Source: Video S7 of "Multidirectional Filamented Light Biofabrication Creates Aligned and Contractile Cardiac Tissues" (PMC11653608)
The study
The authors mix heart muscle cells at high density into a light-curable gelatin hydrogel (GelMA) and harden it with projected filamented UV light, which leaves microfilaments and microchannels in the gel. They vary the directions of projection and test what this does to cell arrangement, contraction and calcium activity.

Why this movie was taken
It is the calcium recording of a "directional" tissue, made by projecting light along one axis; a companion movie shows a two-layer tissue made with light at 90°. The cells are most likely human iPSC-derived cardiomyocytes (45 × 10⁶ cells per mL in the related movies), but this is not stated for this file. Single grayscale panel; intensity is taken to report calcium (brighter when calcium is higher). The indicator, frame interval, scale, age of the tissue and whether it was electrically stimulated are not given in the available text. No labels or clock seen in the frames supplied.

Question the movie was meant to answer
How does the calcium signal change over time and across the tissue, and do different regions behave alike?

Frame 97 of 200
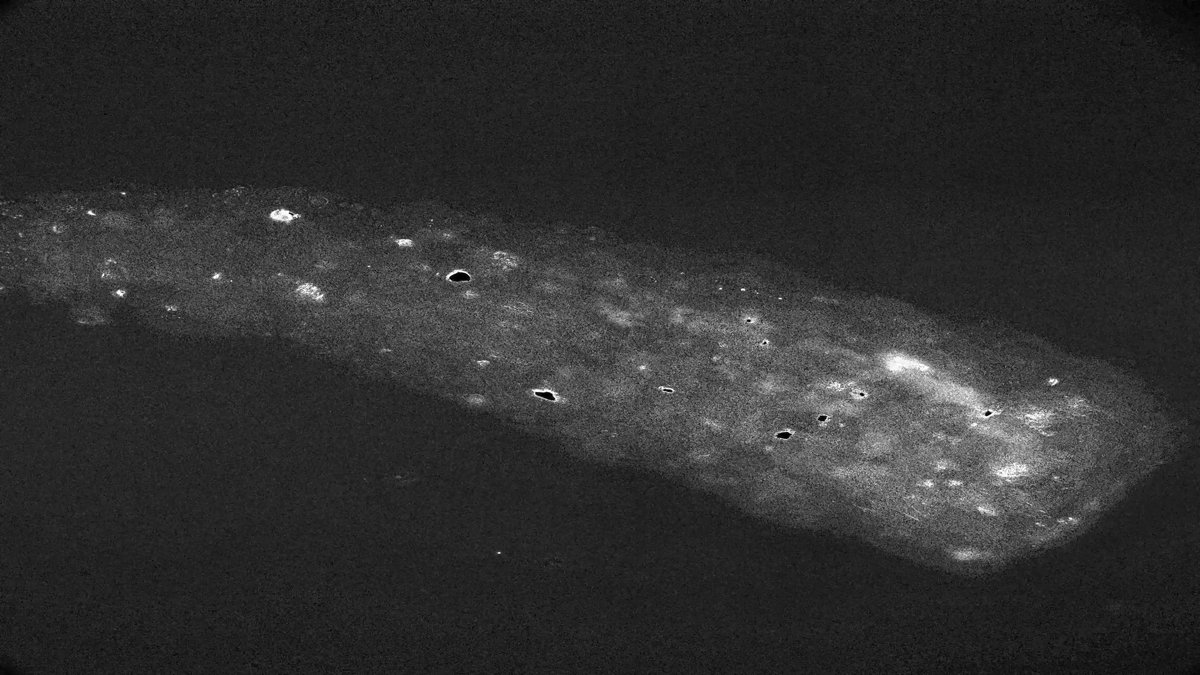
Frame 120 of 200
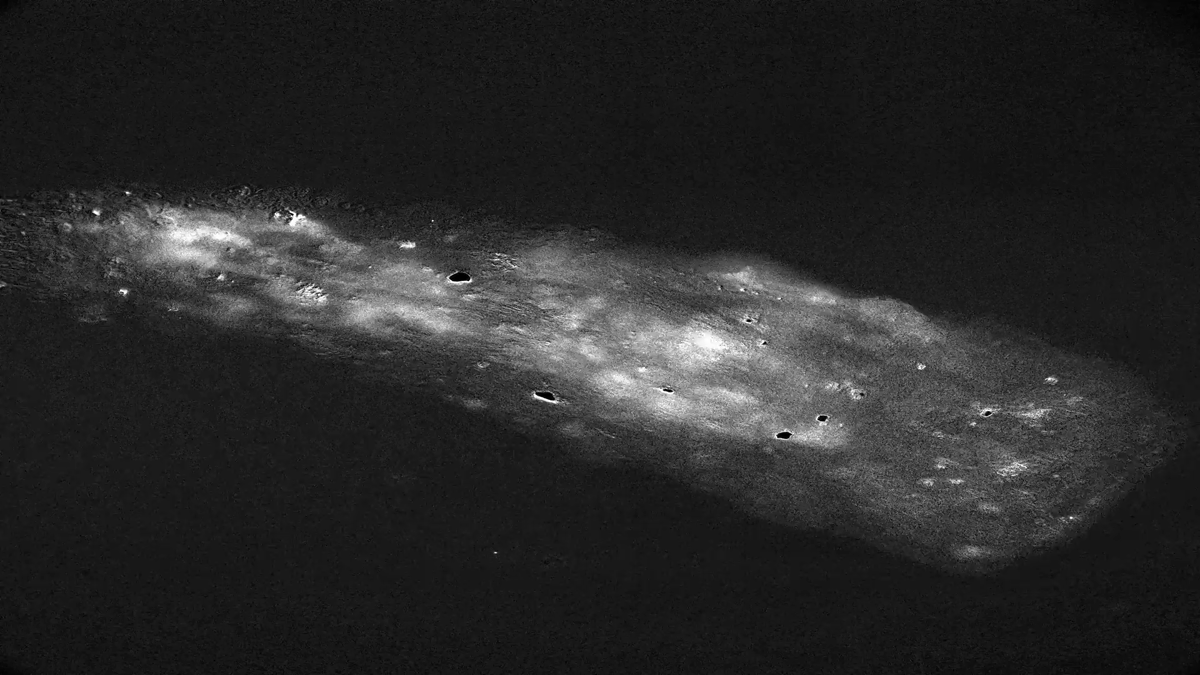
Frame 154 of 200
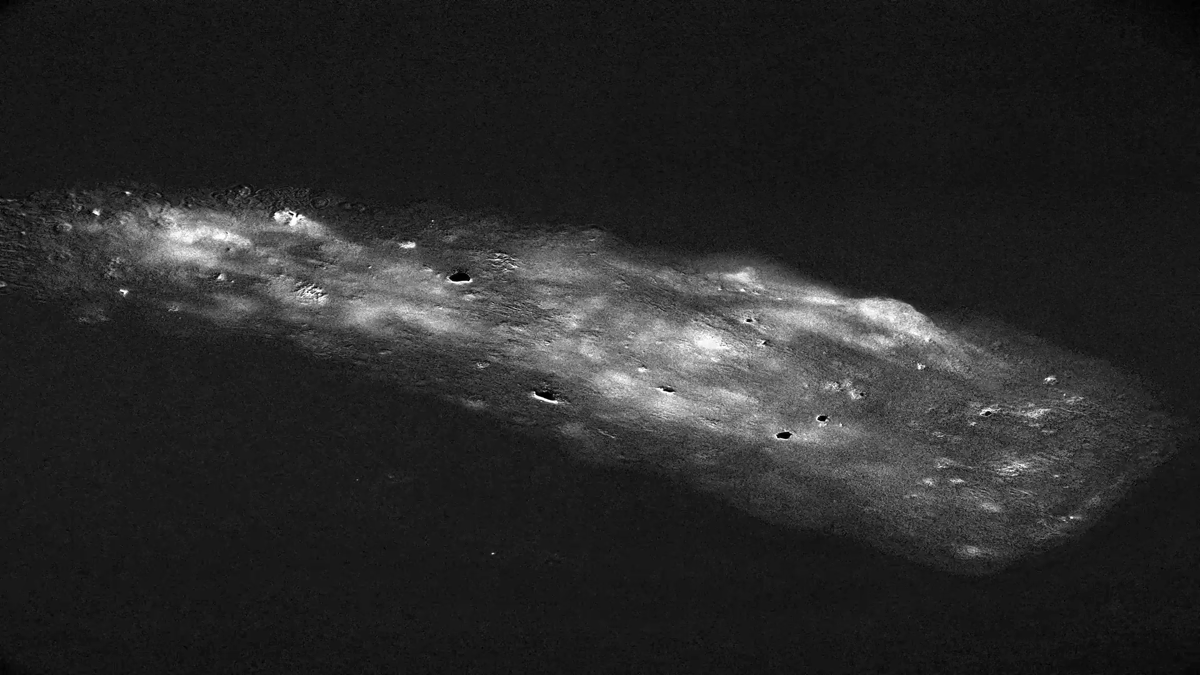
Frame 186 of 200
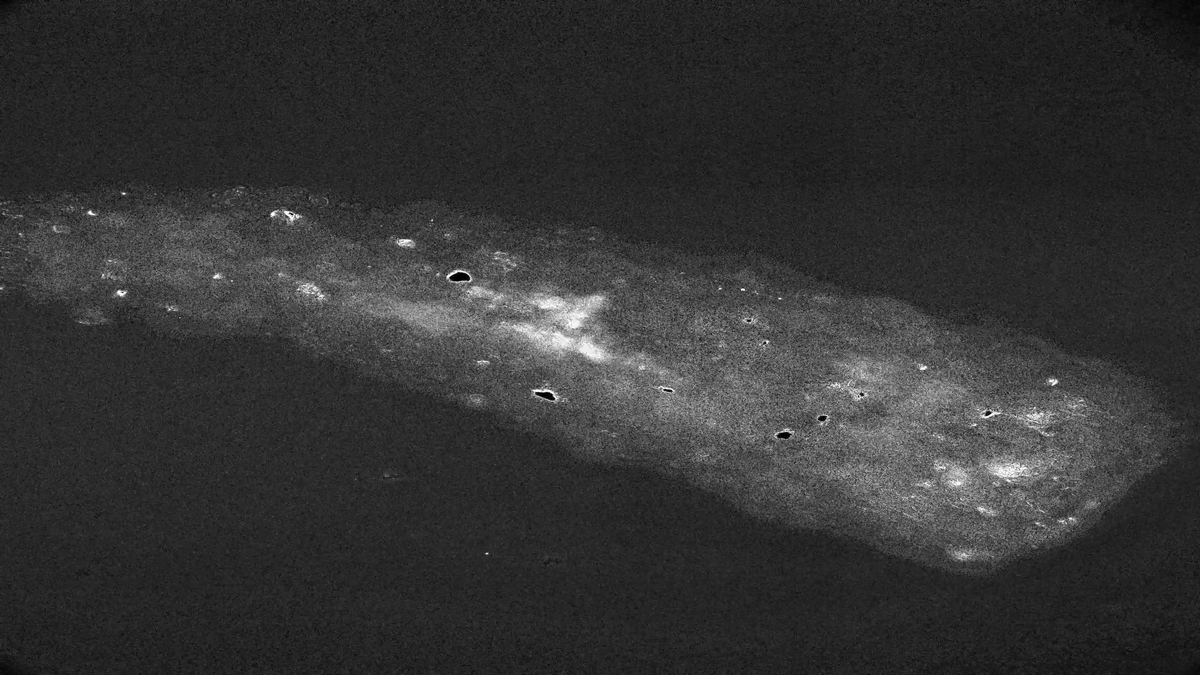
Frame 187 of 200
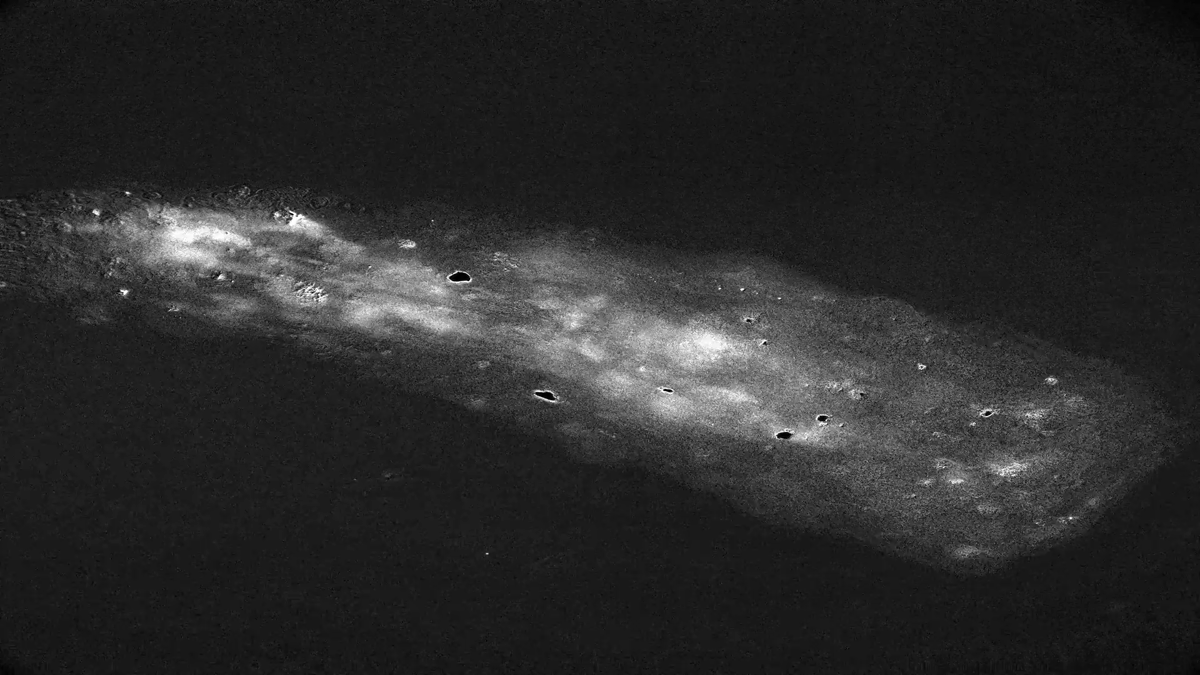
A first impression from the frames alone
The fastest and among the slowest groups appear to lie side by side. Seen: the stretch repeats every 14.6 frames. The patches among the broad-end voids repeat about every 17.7 frames (22 to 199). At 182 both are lit, with one patch lying close beside the stretch, yet each keeps its own rate. The rates therefore do not grade smoothly across the tissue; they appear to step over a short distance. Inference: a narrow electrical barrier, such as a cell-free channel, a seam of cured gel, or a depth gap, may run along the axis here. If the barrier follows the printed pattern, the projection that aligns cells may also insulate neighbouring tracts.

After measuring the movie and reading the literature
Neighbouring heart-cell groups keep separate beats
In one printed strip of heart tissue, two neighbouring groups of cells flash calcium at clearly different steady rates, with a sudden step where they meet and no influence on each other's timing detected in this short movie.

A well-connected heart tissue has one rate, because the fastest group captures the rest. The first reader claimed that two neighbouring groups in the broad end of this strip break the rule. For this one pair, they do. What separates them cannot be tested here: no file shows the depth, filaments or junctions of this tissue.

The movie needed correcting. Each frame is scaled to its own brightness, so the background dips by a third at every main beat and a naive map paints 17 frames even beside the tissue. With this divided out, the lower marginal band fires 14 times, every 14.6 frames, and the patches among the voids 12 times, every 17.7. At about 17 frames per second that is 1.17 and 0.96 Hz. The main body fires every 16.9. The stretch higher up keeps 16.8 and is not the fast band.

Where the groups touch, the border is a step. Of 28 columns containing both, 18, every one sampled over about 85 pixels, jump directly from slow to fast within 3-9 pixels; the same fit recovers intermediate rates when simulated. Elsewhere they do not touch: in most of the remaining columns a zone at the body's rate lies between, giving the order 17.8, 16.9, 14.6. Thus 'side by side' holds for part of the border only. Peaks are about 25 pixels apart, perhaps 60 µm.

Neither trace holds a measurable share of the other's beats, and neither group's interval depends on the other's phase. The test is small, 10-12 intervals. Against full independence, patch intervals show a suggestive dependence on the body's phase (p=0.08), and amplitudes in the patch chain vary with lag after a body beat, which tails and bleaching may explain.

Uncoupling of this pair is therefore likely, about 80%. A printed channel or seam is one option only. The resting image shows no line, and while the fast band follows the tissue axis, the slow group lies 15° off it. A depth gap is a serious rival: nearby, slow patches and body share pixels yet fire separately. Poor contact between cells suffices.

The paper says some cells are asynchronous and may lack contact, and that its method hinders lateral interaction. It gives no rates or borders. In the companion calcium movie, 12 of 60 sites in a dim corner depart from the main rhythm, some possibly as a 2:1 response. Gel-separated heart cells beating independently are known.

Verdict: observation confirmed for one border; uncoupling likely; barrier and link to printing untested. A z-stack of filaments and calcium in the same tissue would decide.

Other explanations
1) Depth gap (35%). FOR: patch chain and body share pixels yet fire separately, so groups overlap in depth within 60-100 px of this border; imaging was widefield. AGAINST: band and patches abut and hardly overlap. Not excluded without a z-stack.
2) Printed channel or cured seam (15%). FOR: the band lies at 12.2°, the tissue at 12.7°; filaments are 2-30 µm. AGAINST: the patch group lies at 27°; no line in the resting image at the border (dip -1.2 counts, null 0.7 ± 8.4). Printed structure cannot be seen in this channel, so this is weak evidence against.
3) Smooth gradient of rate. AGAINST: 18 of 28 columns step directly. FOR: at x=800-840 the order 17.8-16.9-14.6 is graded, though in plateaus and with the body's own rate.
4) Display scaling or motion making the rates (under 3%). Gain follows the 17-frame beat and cannot make 14.6 or 17.7; both survive correction.
5) Coupled tissue with block or n:m locking (7%). The ratio 1.22 is near 6:5, but phases sweep the cycle without interval modulation for this pair. The body-patch result (p=0.08) leaves some room.
6) Haze removal sharpening the border (inferred from bright-rimmed voids and little haze outside). It could narrow the step, not make two rates.
7) Non-myocyte calcium oscillation (under 5%): fast rise, few-frame decay and about 1 Hz rate look cardiac.

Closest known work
Nearest, PMC11653608 (source, opened): same movie and same idea, asynchronous cells lacking contact with lateral contact hindered. Left as new: the measured rates, the direct step in 18 of 28 columns, and the lack of phase dependence.
PMC517946 (opened): rat cardiomyocytes separated by agar beat independently and synchronise within 90 min of touching through a channel. Same principle; differs in being single cells in 2D chambers.
PMC11196475 (opened): iPSC-CM in gelatin gel; the passages read do not compare neighbouring groups.
PMC3123623 (not opened): two cardiomyocyte networks synchronised through fibroblasts.
PMC12677601, PMC12510276 (not opened): FLight skeletal muscle.
The searches found no rate-border map in filamented-light heart tissue, but they cover only titles and abstracts of open papers.

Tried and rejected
Fourier period map on uncorrected frames: false 17-frame periods even outside the tissue. Dark seam: seen in one profile (94 against 106-120 counts), not along the border against random paths. Phase resetting between the pair: none found. Body-to-patch phase dependence: r2 0.50, p=0.08, n=10, unresolved. Refractory interaction in the patch chain: body amplitude is lower (45-63 against about 75) soon after a patch beat, and patch amplitude lower soon after a body beat; decaying tails and bleaching may explain this, but interaction is not ruled out.

